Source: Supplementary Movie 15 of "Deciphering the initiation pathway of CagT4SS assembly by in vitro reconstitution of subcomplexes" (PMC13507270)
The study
The authors purify three proteins of the Helicobacter pylori Cag type IV secretion system (CagX, CagM and a CagY fragment, CagY PRC-OMCC), made in E. coli, and study how they come together in vitro. No cells are filmed.

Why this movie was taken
It supplies data for a temporal standard deviation analysis, which measures how much the height at each point varies over time. Two panels show CagM-CagX ring complexes, assembled beforehand on APTES-treated mica, imaged in liquid by high-speed atomic force microscopy. Top: with CagY PRC-OMCC added (0.6 µM according to the methods). Bottom: CagM-CagX only. There is no fluorescent marker; the orange scale shows surface height, presumably brighter for higher (no colour bar is visible). Continuous scanning, 0.2 s per frame; the printed clock runs from 0.0 to 18.8 s in the frames supplied. Scale bars 20 nm. Horizontal streaks can come from scanning.

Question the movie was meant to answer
How do the complexes and the surface around them look and vary over time with CagY present, compared with without it?

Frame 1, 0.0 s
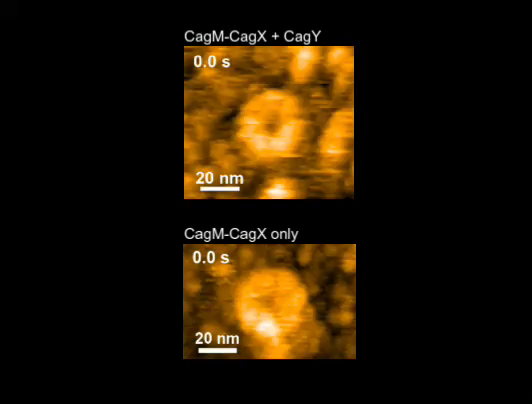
The Cag type IV secretion system is the machine *H. pylori* uses to deliver the oncoprotein CagA into gastric epithelial cells. In the bacterium, CagX, CagY and CagM, together with CagT and Cag3, belong to a large core complex, about 40 nm wide (PMC7511236), that spans the outer membrane and extends into the periplasm. Here only purified subunits are present: rings pre-assembled from CagM and CagX lie on mica, with or without a CagY fragment in solution. The experiment asks whether CagY changes how the rings, and the surface around them, fluctuate in height, as transient binding or flexible subunits might.

At the start, both samples already contain an assembled ring, so the movie does not begin with ring formation. The CagY-exposed ring is roughly 33 to 37 nm across and surrounds a clear central depression, with one side of its rim standing higher. The CagM-CagX ring is slightly wider, about 39 nm, but its centre is shallower and a tall spot sits on its rim, perhaps an extra protein or a raised subunit. Lower material surrounds both rings, looking smeared with CagY and more granular without it. Mobile CagY could cause that smearing, but so could scanning streaks. A single frame cannot show bound CagY or reveal which complex fluctuates more.

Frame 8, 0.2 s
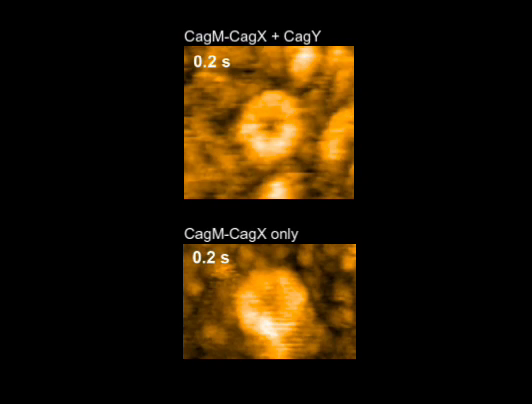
Both rings hold together over this single scan step, so the CagM-CagX scaffold is stable on the 0.2 s scale while its surface height varies. In the CagY-exposed ring, the outer edge stays put, but more of the rim stands high and the dark part of the central depression looks smaller. The surroundings and neighbouring particles rise in the same scan, and the depression keeps its depth and area relative to the rim, so much of this is probably a scan-wide change rather than a protein filling the pore. Flexible subunits leaning inward, or CagY settling briefly, could add to it, but the height also jumps abruptly along one scan line across the ring.

The CagM-CagX ring fluctuates too: its tall spot now extends along the rim, and the rim across from it has risen. Rim movement therefore does not require CagY.

The surroundings differ more. Low material beside the CagY-exposed ring changes shape between scans, whereas most small particles around the other ring keep their places. Loosely held, mobile CagY would probably explain this, but one pair of scans cannot establish it.

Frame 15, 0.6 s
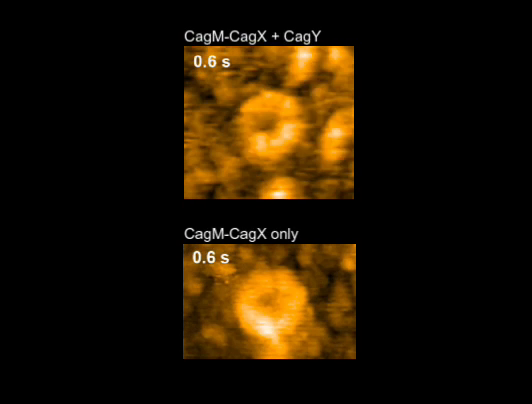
The CagY-exposed ring reopens its centre, so the narrowing was reversible. The depression stays small through 0.4 s, then is wide again at 0.6 s, while the continuous high arc on the rim breaks into separate patches. Because the outline holds, subunits probably have not left the scaffold. A CagY fragment that occupied the pore for a few tenths of a second and then left would fit, as would flexible domains swinging inward and back. A sharp step along one scan line at the pore edge means the tip may exaggerate the change.

The CagM-CagX ring argues against a purely CagY-driven explanation: its centre also becomes more distinct, although its tall rim spot stays put, as expected for a firmly held protein.

Low material around the CagY-exposed ring rearranges at each scan, with brief streaks appearing and vanishing, which supports loosely held protein. Without CagY most particles persist, but one or two beside the ring change shape, so that surface is not fully static either.

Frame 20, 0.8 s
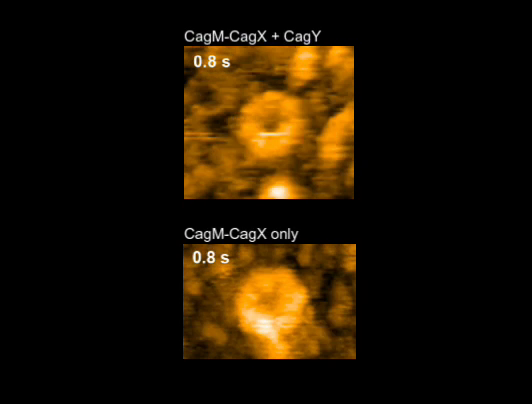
The CagY-exposed ring loses most of the tall patches on its rim within one scan, while its outline and central depression persist, though the depression is now narrower. Material that disappears this fast was probably either loosely bound CagY leaving or flexible domains folding down; a firmly integrated subunit would be expected to stay. A thin, very high line now crosses the rim at the pore edge. Its restriction to about one scan line means that whatever caused it lasted only a small fraction of the scan. A CagY molecule touching down briefly could do this, but streaks at nearly the same scan line on the surface beside the ring make a tip disturbance equally plausible.

The neighbouring tall particles also change, one losing its high spot, so the variation is not specific to this ring.

The CagM-CagX ring keeps its tall rim spot, but the adjoining rim rises and its centre becomes less distinct again. Most particles around it hold their positions, still the steadier surface.

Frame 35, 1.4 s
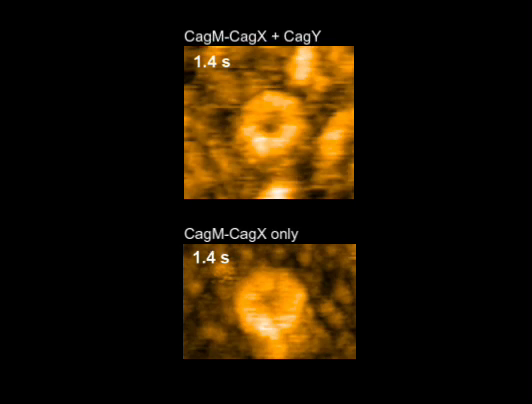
The CagY-exposed ring switches between higher and lower states on an intact scaffold. A tall arc returns to one side of its rim at 1.0 s while the centre nearly fills in. By 1.2 s the arc has shrunk to isolated spots and the centre is open; at 1.4 s the arc is back, with a tall patch on the opposite rim and a narrow pore. Because height returns to the same sector, the loss at 0.8 s was reversible. That favours tethered flexible domains, or CagY repeatedly visiting a preferred site, over permanent loss of protein. However, neighbouring tall particles rise and fall in some of the same scans, so varying tip contact may contribute.

The CagM-CagX ring changes less: its tall spot briefly spreads into two rim peaks at 1.2 s but stays in the same sector, and its centre remains shallow. Small particles beside it become more distinct by 1.4 s, while the surface near the CagY-exposed ring keeps rearranging more extensively.

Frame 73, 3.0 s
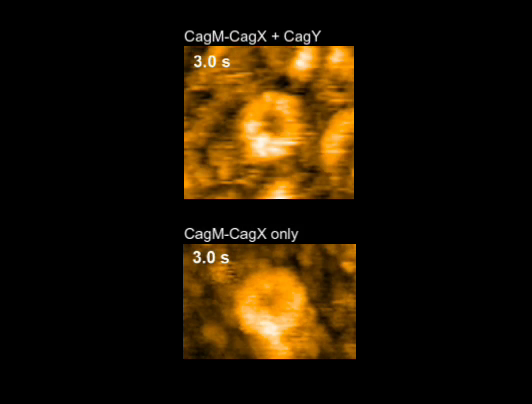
The CagY-exposed ring now shows two kinds of height behaviour on one scaffold. One rim sector stays tall in every scan, while the rest of the rim rises and falls. At 1.6 s separate tall patches ring an open pore; by 1.8 s only the spot in that sector remains. It broadens and narrows until 2.6 s, then at 3.0 s it is large again and patches have returned elsewhere. The lasting spot is probably a firmly held protein or raised subunit, much like the tall spot on the CagM-CagX ring. The recurring patches fit flexible domains or brief CagY visits, although streaks across the tall sector at 3.0 s suggest unstable tip contact there.

The pore stays visible throughout, so the earlier near-filling is not a regular cycle.

The CagM-CagX ring keeps its shape and tall sector with smaller changes. Particles along one flank reshape and blur, however, making this surface less steady than the earlier notes implied.

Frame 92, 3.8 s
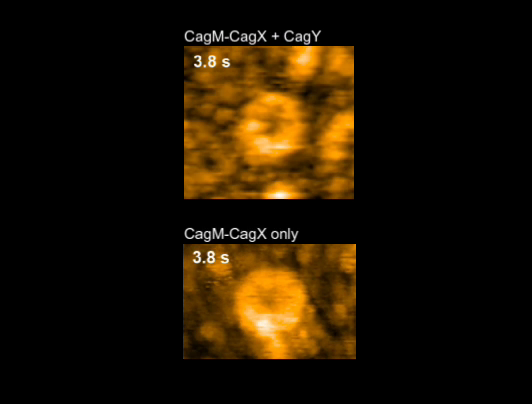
The CagY-exposed ring settles to a lower state over several scans while its scaffold stays closed. Its tall sector shrinks from 3.0 to 3.6 s and the pore becomes shallow at 3.4 to 3.6 s, reopening partly by 3.8 s. Central filling therefore recurs, and here it accompanies a falling rim, so the two need not rise together. Flexible domains folding off the rim and over the pore could do this, as could CagY shifting position. A neighbouring particle also loses height, though another stays tall, so tip contact may explain only part of it. A separate spot beside the pore persists, probably a second firmly held site.

Around this ring, streaks give way by 3.8 s to discrete rounded particles, so the earlier smearing is not a constant property of the CagY surface: loose protein may pause, or scanning may be steadier.

The CagM-CagX ring keeps its outline and tall sector, which spreads along the rim at 3.6 to 3.8 s, partly with a scan-line edge.

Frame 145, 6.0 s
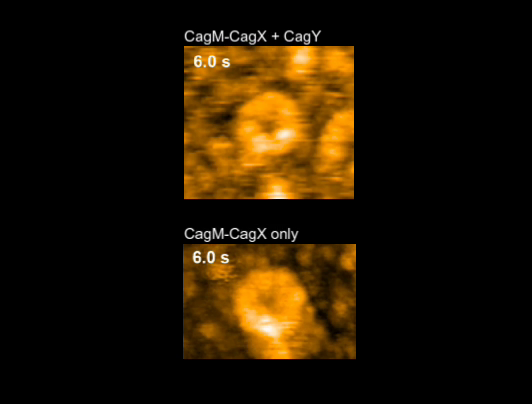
The CagY-exposed ring gains a compact, very tall spot at the pore edge at 5.8 s, still higher at 6.0 s, when it stands about twice as far above the surface as the rim around it, beside the lasting tall sector. Neighbouring particles do not brighten to match, so a local event is likelier than a general change in tip contact: probably CagY docking or a flexible domain standing up. A lower patch occupied about the same place at 4.8 s, suggesting a revisited site. That earlier rise carries less weight, because much of the rim and a neighbouring particle rose together, then fell by 5.2 s.

The spot I called a second firmly held site sinks at 5.2 s and stays down through 5.8 s while the pore beside it is wide and deep, then returns weakly at 6.0 s as the pore narrows. It is therefore not firmly held; a domain folded away for about 0.8 s, or a protein that left and was replaced, would fit. The pore also nearly filled at 4.0 s, so it swings both ways on an intact scaffold.

The CagM-CagX ring raises much of its rim from 4.0 to 4.6 s, without CagY, but its height later retreats toward the same tall sector. Its surrounding particles mostly stay put, whereas the discrete particles around the CagY-exposed ring blur back into streaks.

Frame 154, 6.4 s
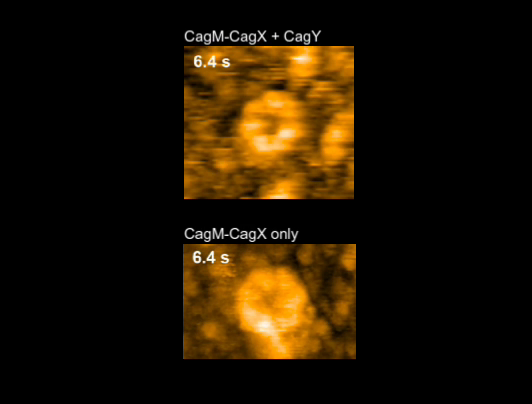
The CagY-exposed ring keeps its new tall spot at the pore edge, so whatever rose there by 6.0 s is not a single-scan visitor. The spot and the lasting tall sector both drop at 6.2 s but stay in place, then recover at 6.4 s. A particle beside the ring also flattens and regains its peak, so weaker tip tracking could explain part of that dip. By 6.4 s the spot on the opposite flank of the pore is clear again and a patch stands on the far rim, giving separate peaks around an open centre. This return to familiar places suggests flexible domains at fixed positions in the scaffold, or CagY revisiting preferred sites.

The CagM-CagX ring holds its outline and shallow centre. Its tall spot contracts by 6.4 s and runs into a band of material leading off the ring, so it may partly belong to an attached neighbouring protein rather than to a raised ring subunit. Most surrounding particles stay put, while streaked low material around the CagY-exposed ring keeps rearranging.

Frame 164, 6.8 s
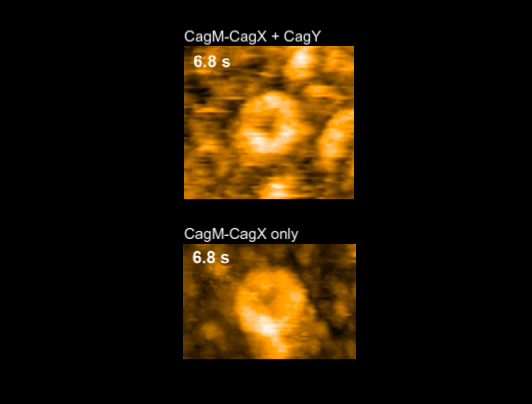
The CagY-exposed ring redistributes height around an intact scaffold, and only its long-lived tall sector stays high throughout. At 6.6 s the compact peak at the pore edge and the patch on the opposite flank both sink, while the far rim gains height and the pore becomes broad but shallow. The pore-edge peak therefore lasts several scans but is not permanently raised, as expected for a flexible domain or CagY that holds a site briefly. By 6.8 s much of the rim is high, from the far side round to the tall sector, and surrounds a deeper, narrower pore. Neighbouring particles also rise then, so better tip tracking could explain part of this; it need not mean that more CagY bound.

A rounded particle beside this ring smears away at 6.6 s, and different low material lies there by 6.8 s, consistent with weakly held protein.

The CagM-CagX ring keeps its tall sector and the attached band. Its centre nearly fills at 6.6 s and partly reopens by 6.8 s, so central shallowing does not require CagY.

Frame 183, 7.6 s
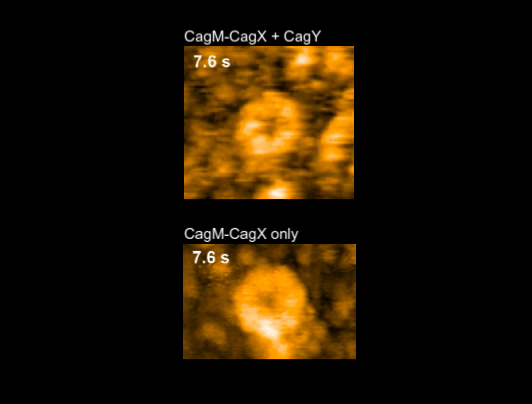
The CagY-exposed ring breaks its high rim back into separate patches, while the scaffold stays closed. The far rim falls to a thin arc at 7.0 s and the pore becomes shallow. By 7.4 s the pore is open and round, with two compact peaks on the near rim: one in the long-lived tall sector, the other at the pore edge beside it, probably the site that rose at 6.0 s. Both sink by 7.6 s, as the opposite pore flank stands out again and the pore narrows. A neighbouring particle gains sharp peaks in that last scan, so a general loss of tip contact explains the drop poorly; flexible domains folding down or CagY leaving briefly fits better. The streak over the tall sector at 7.0 to 7.2 s may still be a tip effect.

Low material between the ring and this neighbour thins out by 7.6 s, probably weakly held protein moving away.

The CagM-CagX ring keeps its tall sector, attached band and shallow centre, with only small rim changes.

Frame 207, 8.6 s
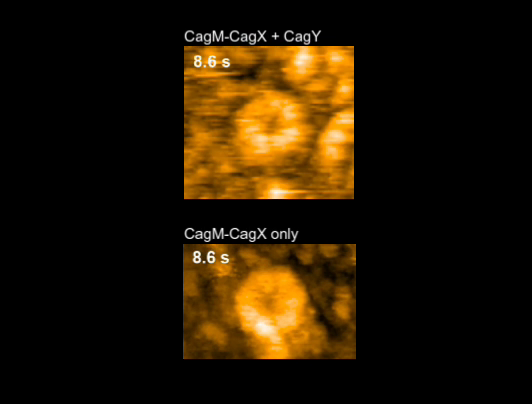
The CagY-exposed ring changes height at separate sites on its rim rather than as one unit. By 8.0 s most of the rim has flattened, including much of the near-rim arc that contains the long-lived tall sector, yet the pore-edge peak stands out sharply. At 8.2 s this reverses: the pore-edge peak is gone, while the near rim and one flank are tall. A general change in tip contact would not readily produce such opposite changes, so flexible domains moving independently, or CagY visiting different sites, fit better. The tall sector is therefore less constant than I suggested.

At 8.6 s patches return all around the narrowed pore, but neighbouring particles rise too and long streaks cross the surface, so that gain is weaker evidence for binding.

The CagM-CagX ring spreads height along its rim at 8.0 s, again without CagY, then contracts it. By 8.6 s its peak lies on the rim and the attached band is lower, so the peak probably belongs mainly to the ring.

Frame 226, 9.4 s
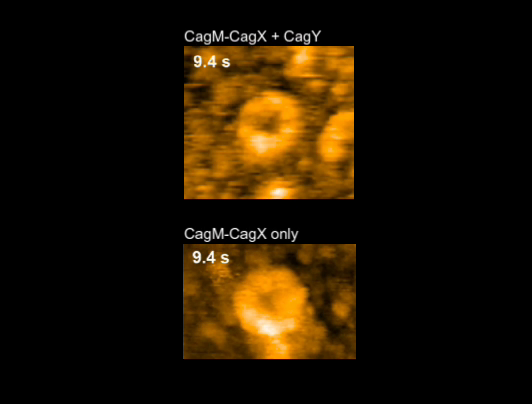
The CagY-exposed ring rises almost all the way round and then drops within one scan, without losing its scaffold. At 9.0 s height is concentrated in the long-lived tall sector and one pore flank. By 9.2 s nearly the whole rim is high, and by 9.4 s it has fallen back to that sector plus a small far-rim patch around a wide pore. Nearby particles and the low surface brighten at 9.2 s in roughly the same proportion and dim afterwards, so a scan-wide change in displayed height or in tip contact probably explains most of this pulse, rather than CagY binding everywhere at once. The pore gives more local evidence: material juts into it at 9.2 s and is gone at 9.4 s, as a flexible domain or visiting CagY might do. The tall sector survives every scan, so it is a favoured site even if not permanently raised.

The CagM-CagX ring only spreads and contracts its peak along the same rim sector. Most particles around it stay put, whereas low material around the CagY-exposed ring keeps rearranging.

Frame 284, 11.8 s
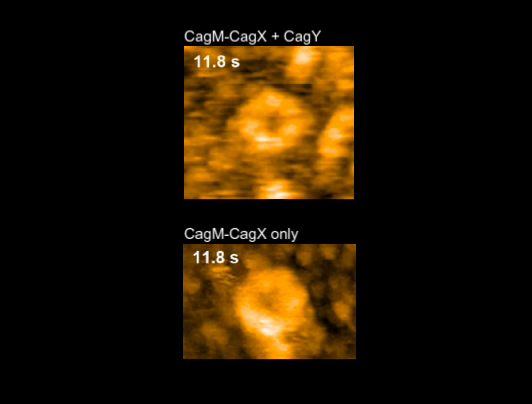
The CagY-exposed ring now keeps several raised sites at once for more than a second, rather than concentrating height in one sector. A patch rises on the flank beside the long-lived tall sector at 9.6 s and, changing shape, stands in every scan to 11.0 s, while raised material across the pore comes and goes and the far rim flickers. By 11.6 s most of these sites have sunk, leaving one compact peak in the tall sector beside a deeper pore; by 11.8 s they are back. Repeated return to separated positions favours flexible domains at fixed places in the scaffold, or CagY held longer at preferred sites; neither can be identified from height alone.

At 11.8 s the ring looks broader from flank to flank, about 40 nm against a usual 34 nm, and more angular, with a narrower pore. Loosely attached protein or scaffold flexing could do this, but scan distortion could too, so one scan does not show remodelling.

The CagM-CagX ring keeps its outline and tall sector while its centre varies in depth. The peak merges with the attached band again at 9.8 to 10.6 s, weakening my view that it belongs mainly to the ring. Its surrounding particles mostly persist, although one nearby stays speckled, perhaps loosely held.

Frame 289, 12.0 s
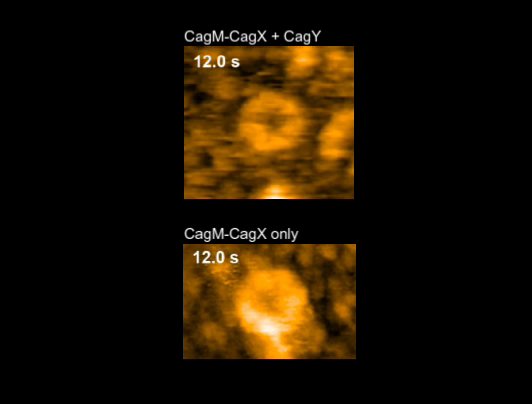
The CagY-exposed ring loses the contrast of all its tall patches within one scan and returns to a rounder, more compact outline, about 34 nm wide, around a shallow, still visible pore. The broad, angular shape at 11.8 s was therefore not lasting remodelling: loosely attached protein may have left the flank, or that scan was distorted. Most of the height loss is probably not molecular, because the surrounding surface and all the large neighbouring particles drop too, the tallest of them included, as a scan-wide change in displayed height or tip contact would cause. Flexible domains folding down or CagY leaving could add to it, but nothing in this scan separates the ring from its surroundings. Even the long-favoured tall sector is now only slightly higher than the rest. Small deep gaps appear in the low layer beside the ring; weakly held protein may have moved off, though the general drop deepens them too.

The CagM-CagX ring keeps its tall sector, which still runs into the attached band. The nearby speckled particle becomes more diffuse, supporting loose attachment without CagY.

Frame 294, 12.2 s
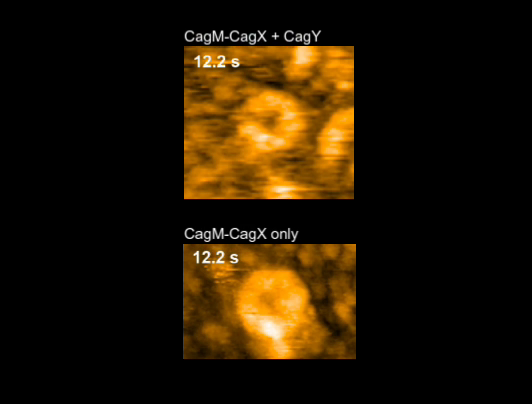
The CagY-exposed ring regains its familiar raised sites within one scan, so the flattening at 12.0 s did not mean lasting loss of protein. Height returns to the near-rim arc with the long-favoured tall sector, and patches reappear on the far rim and across a more distinct pore. The surrounding surface and most neighbouring particles rise too, so recovery from a height offset or changed tip contact probably accounts for much of this. The gain is uneven, however: one flank stays low and streaked between the raised arcs. Flexible domains or CagY at preferred sites could produce that pattern.

The deep gaps beside this ring largely close as the surface rises, which weakens my earlier reading that protein had moved off; the offset may have exaggerated them, or mobile protein refilled them.

The CagM-CagX ring contracts its tall sector to a compact peak and its centre becomes slightly clearer, again without CagY. Its nearby particle remains speckled, while most others keep their places.

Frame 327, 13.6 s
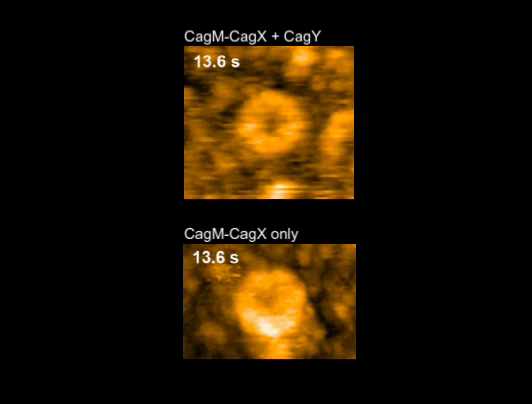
The CagY-exposed ring ends this interval as a nearly even, round annulus, having moved its height between sites on a closed scaffold. At 12.4 s patches surround the pore; by 12.6 s most have sunk, leaving one compact peak in the long-favoured tall sector. That peak breaks up, patches spread around the rim at 13.0 s, and at 13.4 to 13.6 s the rim is almost even, with only weak flank spots around a narrow pore. Even the favoured sector is then no higher than its neighbours, so protein there is probably flexible or exchangeable rather than fixed. The large neighbouring particle also drops by 13.4 s while another stays tall, so tip contact may explain part of the loss.

The CagM-CagX ring gives a useful control: at 12.4 s ring, particles and background all dim by about a quarter, while one thin, very tall line crosses the rim, and all recover by 12.6 s. Proportional dimming of this kind suggests that each scan is displayed on its own height scale, which a single spike can stretch, so a whole-panel fade here is not protein loss. The tall sector then widens along the same rim by 13.6 s, its centre stays shallow and the attached band persists.

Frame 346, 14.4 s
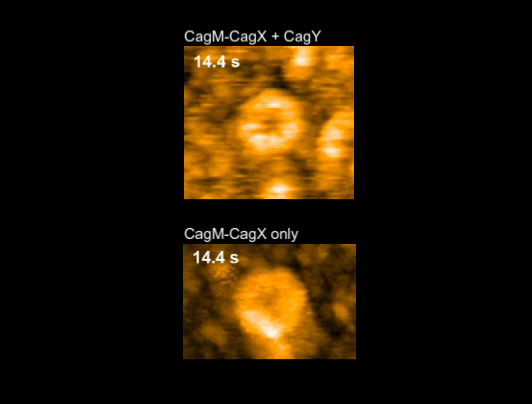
The CagY-exposed ring regains its raised sites, so the even annulus at 13.6 s was a passing state. At 13.8 s patches stand on the far rim, both flanks and the near rim. By 14.0 s most have sunk, leaving one compact peak in the long-favoured sector beside an open pore, and at 14.2 s they return, persisting to 14.4 s around a narrower, shallower pore. Tall neighbouring particles also sink at 14.0 s and recover, while the low background barely changes, so a compressed height scale or poorer tip tracking of tall objects probably sets much of this swing. The return to familiar places still fits flexible domains at fixed positions, or CagY revisiting preferred sites.

A notch indents the outer edge between one flank and the near rim at 14.0 to 14.2 s, then largely fills by 14.4 s. A peripheral domain may have moved aside, or loosely held protein left and returned, though scan distortion remains possible.

The CagM-CagX ring also raises patches around its rim at 13.8 s, without CagY, then contracts them into its usual sector, still joined to the attached band.

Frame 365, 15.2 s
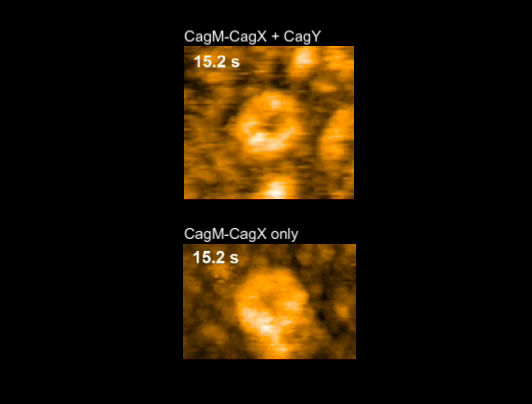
The CagY-exposed ring holds its raised sites for several scans and then lowers most of them together, on a scaffold that stays closed. From 14.6 to 15.0 s, tall material stands on the near rim, one flank and the far rim around a clearer pore. By 15.0 s it has resolved into separate patches, with another on the opposite flank. At 15.2 s the flanks sink and the far rim keeps only a compact spot, while the long-favoured near-rim sector stays highest and the pore becomes shallow. One large neighbour and the background drop too, but another neighbour stays tall, so an offset is only part of the explanation; flexible domains folding down or CagY leaving could add to it.

A small point juts outward from one flank at 14.8 s and is gone by 15.0 s, perhaps a brief CagY contact or a peripheral domain swinging out.

The CagM-CagX ring raises much of its rim around a clearer centre at 14.8 s, again without CagY. By 15.2 s its tall sector runs into the attached band, with a new patch on the adjacent flank.

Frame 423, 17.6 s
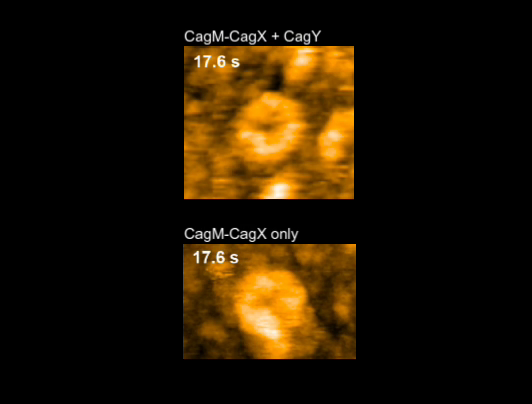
The CagY-exposed ring keeps favouring the same near-rim and flank sites, losing height there only briefly. The near-rim arc and a flank patch stay tall around an open pore at 15.6 to 15.8 s, then shrink to small spots around a narrower pore at 16.4 s. By 16.8 s both sites are tall again and the pore has reopened. One large neighbour stays tall through the dip, so flexible domains folding down and standing up, or CagY leaving and returning, may add to any tip effect. By 17.6 s the flank patch and near rim form one curved ridge beside a narrow pore, on a closed scaffold.

The surface beside the far rim, already lower than the rest of the low layer in earlier scans, deepens into a distinct gap at 16.6 s and stays so to 17.6 s while nearby low material rearranges. It probably marks a patch bare of loose protein, although the tall ring and the particle beside it could make the tip under-read that spot.

The CagM-CagX ring again spreads height along its rim at 16.8 s without CagY, then concentrates it in its usual sector, with smaller far-rim and flank patches by 17.6 s. Since 14.8 s its far flank has stood somewhat higher than before and its tall sector a little less dominant, so this ring too shifts height over seconds without CagY.

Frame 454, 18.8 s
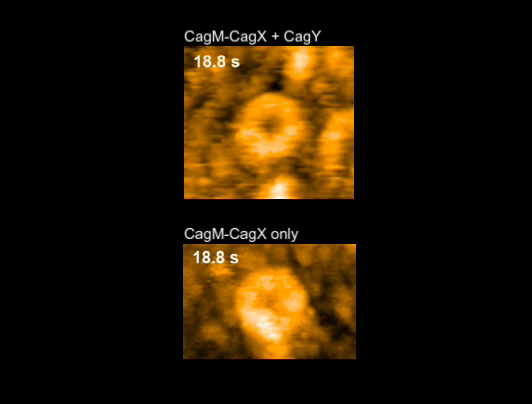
The CagY-exposed ring ends with its pore open and its raised material still in the favoured near-rim sector, which stays tall in every scan here. The adjoining flank patch sinks by 18.2 s, while the pore opens, and returns from 18.4 s without closing the pore. These sites can therefore change separately, as expected for flexible domains at fixed positions or CagY exchanging at preferred sites. The gap beside the far rim stays deep, so that patch has been largely bare for over 2 s while low material elsewhere keeps rearranging.

The CagM-CagX ring lowers its tall sector at 18.0 s, rebuilds it by 18.4 s, and gains a rounded flank patch by 18.8 s, while its centre stays shallow.

Across the movie both scaffolds stay closed and both rims fluctuate, so rim movement does not require CagY. The clearest difference is the surface around the rings: its pattern matches from one scan to the next much less well beside the CagY-exposed ring (correlation about 0.66) than beside the CagM-CagX ring (about 0.93). Loosely held, moving CagY is the probable cause, though one ring per condition cannot exclude differences in scanning.

